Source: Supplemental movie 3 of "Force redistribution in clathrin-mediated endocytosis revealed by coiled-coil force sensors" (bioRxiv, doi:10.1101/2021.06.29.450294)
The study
The authors build small coiled-coil peptides as force sensors, calibrate them with optical tweezers, and insert them at chosen positions in End4p, the fission yeast homologue of HIP1R. End4p links the plasma membrane to the actin cytoskeleton at sites of endocytosis.

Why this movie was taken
It is part of the first description of living fission yeast (S. pombe) cells in which the sensor cc-11pN sits just before the actin-binding THATCH domain of End4p. End4p is tagged at its C-terminus with mEGFP. There is one panel in inverted contrast, so darker means more End4p signal. Each frame is a maximum projection of whole-cell confocal sections (21 sections, 0.5 µm apart, by the general methods). The box marks a region that the authors enlarge in a figure. The printed clock (minute:second) runs from 00:00 to 05:00 over 31 frames, about 10 s apart if evenly spaced. Scale bar 5 µm. No drug treatment is stated.

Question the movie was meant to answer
Where is the End4p signal in these cells, and how does it behave over several minutes?

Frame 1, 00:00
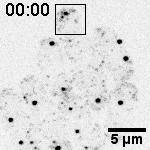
Fission yeast take up membrane through clathrin-coated pits, and turgor pressure pushes back so strongly that actin must help drive each pit inward. End4p carries that force: its N-terminal ANTH domain binds the membrane, a coiled coil spans the middle, and the C-terminal THATCH domain grips actin filaments. In wild-type fission yeast, endocytic proteins gather in many small cortical patches, mostly at growing tips or the division site, and each lasts tens of seconds. Here cc-11pN sits just before THATCH, a coiled coil expected to unfold if tension there exceeds roughly 11 pN. The mEGFP lies beyond it, so the signal reports where End4p is, not force directly.

At this moment End4p is distributed very unevenly. Much of it sits in a few compact, isolated foci, many about 0.6 µm across, while faint puncta and hazy crescents, probably cortical patches at cell ends, hold far less. The boxed area has two strong spots among weaker ones. The large foci look more like accumulations than ordinary patches, perhaps End4p assemblies or stalled sites, though overlapping patches in the projection could contribute. Cell outlines are not visible, and one frame cannot show persistence: patches should turn over within a minute, whereas stable assemblies should remain.

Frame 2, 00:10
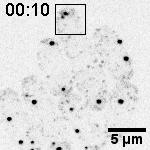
End4p now separates into two behaviours. The large accumulations all hold their signal over 10 s, while many faint puncta change: in the middle of the cell group new weak spots appear beside one that stays put, and in the boxed area several weak spots fade while the two strong ones remain almost unchanged. The turnover of faint spots fits ordinary endocytic patches assembling and disassembling, although some are dim enough for noise or missed optical sections to matter.

Several large foci also shift by roughly 0.1–0.2 µm in different directions while others hardly move, so stage drift alone cannot explain it. Those that shift are probably loosely held, such as cytoplasmic assemblies jostled by their surroundings or assemblies on a flexible tether; the still ones may be anchored at the cortex. None moves far and disappears, as an internalising patch would, but 10 s is still shorter than a normal patch lifetime.

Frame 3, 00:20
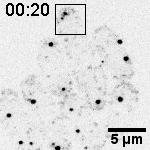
The large End4p accumulations are still intact after 20 s, and they now differ more clearly in mobility. The one near the left edge of the field moves about 0.45 µm and another, at lower right, about 0.3 µm, yet both stay compact and dense. The two at the upper-right edge of the cell group and the smaller one near the centre barely move. This range fits dense assemblies loose in the cytoplasm in some places and held, probably at the cortex, in others. The movement alone does not show internalisation, because the moving foci do not dim or break up.

The weak population keeps turning over. In the central cluster one spot persists as a sharp point while its neighbours fade or blur, as expected for short-lived patches. Beside a large focus at left, a weak spot disappears and a smear now touches that focus: the weak spot may have moved there, or a new patch may have formed, and 10 s sampling cannot tell. In the box, both stronger spots persist, slightly farther apart.

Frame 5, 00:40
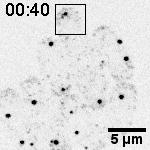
The large End4p accumulations are lasting as stable bodies, all intact after 40 s. The focus at the bottom edge moves about 0.8 µm, mostly in the last 10 s, nearing but not merging with its smaller neighbour. One at right of centre moves about 0.45 µm and then partly returns. Such uneven, reversing motion suggests loose cytoplasmic bodies jostled or carried by flow, rather than pits pulled steadily inward; actin-driven movement is not excluded. The pair at the upper-right edge and the central focus still barely move, so they are probably anchored.

The sharp weak spot between them dims slightly but stays at exactly the same place, present since 00:00, so it is a lasting site and not one of the fast-changing puncta. The smaller boxed spot pales and merges with the outline of its larger neighbour, which persists. One cell-end crescent gains a spot at its apex, probably a newly assembling patch. End4p carrying cc-11pN therefore still appears to turn over at some weak cortical sites.

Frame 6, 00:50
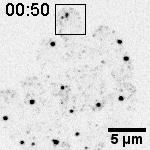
The large End4p accumulations still behave as long-lived, mobile bodies, now intact through 50 s. The one at the left edge moves about 0.5 µm and the one right of centre about 0.45 µm, without obvious loss of signal. At the bottom edge, the large focus and its smaller neighbour now share one elongated outline; they may be contacting or fusing, but overlap in the projection would look the same. The upper-right pair stays put, consistent with anchoring. The central focus shifts about 0.3 µm along with its weak companion, so my earlier reading of it as anchored is weakened; perhaps both ride on moving surroundings.

The main change is in the box. Its dominant focus, compact and dense since 00:00, stretches along the cell's long axis and its peak pales. This could be one End4p body being drawn out, perhaps starting to divide, or a second structure separating from beneath it in the projection. The smaller spot beside it stands out again, so its paling was not disassembly. The cell-end crescent loses its apical spot while faint puncta stand out along its flanks, as expected if patches assemble and disassemble across the tip.

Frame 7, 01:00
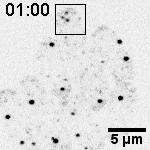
The boxed End4p body appears to split. The focus that was dense for 40 s and elongated at 00:50 is now two spots about 1 µm apart on either side of its former place, each weaker than the original but together carrying about as much signal as the stretched body. Fission of one body explains the order compact, elongated, double; two overlapping bodies moving apart, or a new patch assembling as another fades, would look similar at 10 s intervals. The smaller spot beside them stays put. Splitting into similar halves would suit fluid, condensate-like material better than a rigid aggregate.

The other large accumulations have now lasted a full minute, longer than an ordinary patch, which strengthens the case for stable assemblies. The one right of centre moves about 0.5 µm and stays dense, whereas the upper-right pair holds still. At the bottom edge, the smaller body is again distinct against its larger neighbour, so they have not yet fused. A smaller focus below the centre shifts about 0.4 µm and pales, through End4p loss or a change in depth. The central focus loses its close companion, and a weak spot appears about 1.3 µm away, so the idea that the two travel together is weakened.

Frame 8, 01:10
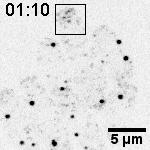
End4p in the box is being dispersed rather than lost. The three distinct spots of 01:00 all pale: the lower of the two separated pieces keeps only about half its signal, the upper broadens into a smear nearly 1 µm long, and faint puncta appear between them, yet the signal summed over the boxed cell end stays the same. A shared shift in depth or simple disassembly should have lowered that sum. Breaking up into smaller End4p structures fits best, with new patches assembling among them as a possible contribution.

Elsewhere the accumulations still behave as stable bodies. At the bottom edge, the large body and its smaller neighbour both move about 0.35 µm in nearly the same direction and stay in contact. That makes chance overlap less likely and suggests they are attached or carried by the same surroundings. The smaller focus below the centre moves a similar distance and darkens again, so its earlier paling was probably not End4p loss. The central focus stays put while the weak spot near it now lies about 1 µm away. A fresh punctum on the cell-end crescent's flank is probably another assembling patch.

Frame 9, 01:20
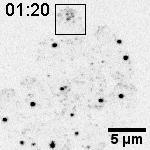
The End4p accumulations remain intact at 80 s, and each keeps its own mobility. The left-edge body moves about 0.55 µm while staying dense, and its nearest large neighbour moves less than 0.2 µm in a different direction, so field drift cannot account for the larger move. The upper-right pair is nearly still. The two bottom-edge bodies travel together again, about 0.35 µm, and keep a joined outline, further support for attachment or shared surroundings.

The central focus stays put while a weak spot now lies only about 0.5 µm away, after roughly 1.3 and 1 µm in the two previous frames. One small End4p structure may be approaching it, though successive short-lived patches could give the same pattern.

In the box, End4p is redistributed into a tight group of small spots, and the uppermost smear is gone. The summed signal there falls only slightly, so rearrangement of the dispersed pieces, patch turnover, or both could produce this, while a depth shift alone would not. The crescent's flank punctum has vanished after one frame, consistent with a brief patch, though too brief to be certain.

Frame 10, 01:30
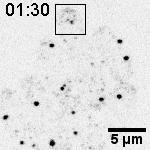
The End4p accumulations persist through 90 s and keep moving independently. The large body at left, nearly still in the last interval, now shifts about 0.5 µm, while the left-edge body moves about 0.3 µm in a different direction. Such changes in mobility suggest a loose body intermittently jostled or carried, rather than a fixed anchor. The upper-right pair again barely moves. The bottom-edge pair is more compact and rounded, with only a small bump left, so the two could be fusing or simply stacking in depth.

The central focus stays put and its weak companion remains about 0.5 µm away, now sharper and swung around it by about 0.3 µm. The constant spacing hints at a tether, but a patch replaced by another nearby would look similar.

In the box, End4p leaves the tight group: one stronger spot appears about 0.6 µm from the nearest former strong spot, and faint puncta line the opposite side as an arc. Patch turnover fits, though movement of a surviving patch is possible.

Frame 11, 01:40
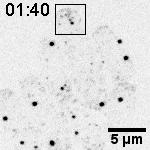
Three End4p accumulations in the lower-middle and right part of the field shift in nearly the same direction without losing density. The one right of centre moves about 0.65 µm, its right-hand neighbour about 0.45 µm, and the smaller focus below the centre about 0.55 µm. The central focus, the upper-right pair and the small focus left of the scale bar hardly move, so this is not field drift. Averaged over the frames so far, the faint End4p signal outlines the cells, and these three bodies lie in three different ones. No single cytoplasmic flow can therefore carry them, and the shared direction is probably coincidence. The bottom-edge body stays compact with only slight elongation, so fusion remains possible, as does stacking in depth.

The central focus's weak companion pales and sits slightly farther away, about 0.6 µm, which weakens the rigid-tether idea and fits a fading patch.

In the box, the stronger spot persists nearly in place and darkens, while the opposite arc gives way to scattered puncta. Fine puncta now trace the neighbouring cell-end crescent more clearly. End4p is therefore probably still exchanging among small tip patches, although these signals are near noise.

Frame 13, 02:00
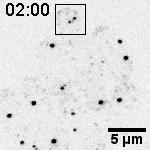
The large End4p accumulations remain intact at two minutes, and their motion is again intermittent. The left-edge body is almost still for 10 s, then jumps about 0.7 µm without losing density, while its large neighbour shifts about 0.35 µm and partly returns. Jostling or brief transport of loose bodies fits this better than a steady inward pull. The upper-right pair stays fixed. The bottom-edge body has stayed single for about 30 s while moving, so fusion or tight attachment looks likelier than chance overlap.

The central focus's weak companion holds its position at about 0.55 µm, which weakens my reading of it as a fading patch; it may be a longer-lived, anchored End4p site.

In the box, one strong, slightly elongated spot with a weak one beside it becomes two distinct spots of similar strength about 0.8 µm apart, with a faint bridge between them. The strong spot may have divided, or the weak one may have gained End4p while both moved; 10 s sampling cannot separate these. The crescent loses its fine outline and becomes a hazy cluster, from patch turnover or a depth shift.

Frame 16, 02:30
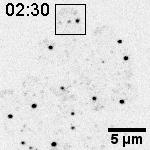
The End4p bodies remain discrete at 2.5 minutes and move independently, as expected of bodies in different cells. The one right of centre steps about 0.4 µm, nearly stops, then travels about 0.9 µm in 10 s, while its right-hand neighbour shifts about 0.4 µm, mostly the opposite way. The faint cell-end signal beside the first body stays behind, so the body probably moves independently of the nearby cortical patches. It looks smaller at the end, through depth or some End4p loss. The upper-right pair remains fixed.

The central focus stays put, but its weak companion, visible near it for about a minute, disappears in the last 10 s. This counts against a permanent assembly and fits a slow patch or several successive ones.

In the box, the two spots stay separate, 0.8–1.1 µm apart, so if they came from one body the division has lasted. One fades almost in place while the other shifts and finally darkens. Such opposite changes argue against a shared depth shift and fit separate loss and gain of End4p, although transfer between the two cannot be excluded.

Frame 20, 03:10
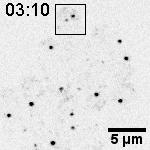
The stronger boxed End4p focus behaves like a long-lived body. It and its weaker neighbour can be followed throughout these 40 s: the stronger one stays dense, nearly still for 10 s, then jumps about 0.8 µm and slows. The neighbour moves only 0.1–0.3 µm per step. They are now separate structures, with fainter cortical puncta around them.

The accumulation right of centre looks slightly larger again after its earlier shrinkage, which favours a depth change over End4p loss. The upper-right pair stays fixed.

A weak punctum appears about 2.6 µm from the central focus, then shifts about 0.5 µm and pales, as a newly formed patch might. At lower left, one small body drifts about 0.5 µm toward the field edge while keeping most of its signal until 02:50, and is gone 10 s later. Its neighbour remains but does not brighten, so it did not visibly take up the lost End4p. The vanished body lay only about 0.7 µm from the edge, within the range of the jumps seen here, so it may have left the field; sudden disassembly is less likely but possible. The central focus blurs and gains a tail, perhaps from a patch overlapping it.

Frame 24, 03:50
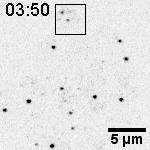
The End4p bodies stay intact to 3 min 50 s, moving in separate bursts. The left-edge body covers most of its roughly 0.9 µm in the first 20 s, then slows. The large focus nearest the box shifts about 0.3 µm and later swings back, as a loosely held body might. The upper-right pair remains fixed.

In the box, the stronger focus sweeps about 1.5 µm past its neighbour in two fast steps, while the neighbour stays within about 0.3 µm. This supports two separate structures, one mobile and one probably tethered. The mobile one pales over the last 20 s, as do the two small foci below the centre. Much of this paling is probably bleaching, because the faint cell-wide signal has fallen to about a third of its starting level in parallel; the densest bodies are too dark in this display to show the same loss.

The central focus loses its tail within 10 s, fitting a brief neighbouring patch. At lower left, another weak spot near noise disappears by 03:40. The weak spot below the upper-right pair's level, toward the field centre, has kept exactly the same place since 00:00, dimming slowly. It far outlasts a wild-type End4p patch, about 40 s (PMC6977972), so it is better read as a small, anchored assembly.

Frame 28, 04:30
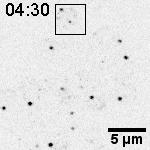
The End4p bodies now differ in how they dim. The upper member of the upper-right pair pales steadily without moving, in step with the faint cell-wide signal, as bleaching would produce. The central focus is different: it holds until about 04:10, then loses about half its signal in place within 20 s, faster than the general decline, so partial End4p loss or a small depth shift between sections probably adds to bleaching. The upper boxed focus darkens over the first 10 s and holds for another 10 s, which bleaching cannot do. The largest bodies still look dense, partly because the display is saturated there.

The large body at left jumps about 0.8 µm in 10 s, almost stops, then returns about 0.5 µm; the bottom-edge body also moves out and back, by roughly 0.35 µm. These reversals fit loosely held bodies jostled or briefly carried, not a sustained inward pull.

The weak spot right of the central focus, first seen at 03:00, remains recognisable in nearly the same place to 04:20, longer than an ordinary patch; one about 0.4 µm away at 04:30 may be the same site shifting or a new patch. The weak spot toward the upper-right pair still marks its fixed position.

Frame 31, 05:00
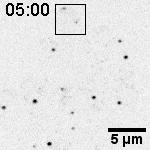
Most End4p signal still sits in a few dense bodies, followable across five minutes. Even the central focus, which paled earlier, survives dim and in place. The large body at left and the one just above the scale bar each make one quick step, about 0.6 and 0.5 µm, in the first 10 s and then nearly stop. The upper-right pair stays fixed. Loose bodies and tethered ones remain the likeliest explanation.

In the box, the upper focus stays dense until 04:50, then pales and smears; the left-edge body and the focus nearest the box dim too. The faint cell-wide signal and the fixed upper-right body are both down to about a fifth of their starting level, so bleaching explains most of the slow dimming, though not the boxed focus's abrupt drop. The lower boxed spot shifts 0.5 µm, then appears 1.3 µm to the other side, by a jump or by replacement.

The weak spot toward the upper-right pair is barely above background but still at the position it has held since 00:00, so it too has lasted five minutes while bleaching. Stable End4p assemblies, large and small, thus coexist with faint puncta that turn over; whether the sensor causes them needs a control strain.

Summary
In wild-type fission yeast, End4p joins short-lived cortical patches, where it links membrane to the actin that pulls pits in against turgor. Here, End4p carrying cc-11pN sits mostly in about a dozen compact bodies, with much less in faint puncta, probably cortical patches at cell ends. Over five minutes most bodies persist. The upper-right pair barely moves, while others make irregular, often reversing steps of up to about 0.9 µm in 10 s (left-edge body, 01:40–02:00; the one right of centre, by 02:30). Bodies also merge and divide, as far as the projection can show: two at the bottom edge become one by 01:30, and a dense boxed body stretches at 00:50 and is double at 01:00.

The faint population keeps changing: puncta come and go at the cell-end crescent (00:40–01:40). The boxed pieces disperse at 01:10 without loss of total signal, and a pair of spots is established by 02:00, one of them dense and mobile. Not every weak spot is transient: one toward the upper-right pair holds the same place for the whole movie. The faint signal and the fixed upper-right body both fall to about a fifth by 05:00, so bleaching explains most of the dimming. A small lower-left body near the field edge is gone by 03:00 and may have left the field.

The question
The movie answers much of it. End4p is concentrated in discrete bodies that far outlast an ordinary patch, about 40 s for wild-type End4p (PMC6977972): most are recognisable at 00:00, 02:30 and 05:00, some fixed and others mobile. A weaker, changing population lies around them, best seen from 00:00 to 01:30, and fits continuing patch turnover. Patch lifetimes cannot be measured, because spots are near noise and frames are 10 s apart. Single frames show no cell outlines, but averaged frames do: the upper-right pair lies along the side of one cell, and many mobile bodies lie inside cells. The projection hides depth, so internalisation cannot be judged. In Supplemental movie 1, End4p-mEGFP without the sensor forms many small changing patches at tips and septum and no such bodies, while movie 2, with the same sensor, shows them again. This links the bodies to the sensor insertion, but the signal reports End4p, not tension, so unfolding is not shown.

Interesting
1. Bodies may behave like liquid condensates. The bottom-edge pair shares an outline at 00:50, travels together, and stays one round body from 01:30 to 05:00 despite moving, which makes stacking in depth unlikely. In movie 2 two bodies touch at 03:30 and are one larger body from 03:40. Overexpressed endocytic Ede1 in budding yeast also forms long-lived condensates that appear to fuse and split (PMC9064294). Confidence: moderate. Test: fast z-resolved imaging, plus FRAP of half a body.

2. A body may split. In the box, a body dense for 40 s elongates at 00:50 and becomes two spots 1 µm apart at 01:00 that together hold about its signal; a second possible division, between 01:50 and 02:00, gives a pair that stays separate. Bodies overlapping in projection remain possible. Confidence: low to moderate. Test: faster volumetric imaging with an actin marker, with and without latrunculin A, to see whether actin pulls bodies apart.

3. Bodies differ in attachment. The upper-right pair and the central focus move a median of 0.02–0.04 µm per 10 s, while the loose ones move about 0.15–0.2 µm with jumps of 0.6–0.9 µm. Some may be anchored at the cortex and others carried by cytoplasm or actin. Confidence: high for the difference in motion, low for its cause. Test: add a membrane marker and an actin marker, and track bodies after latrunculin A.

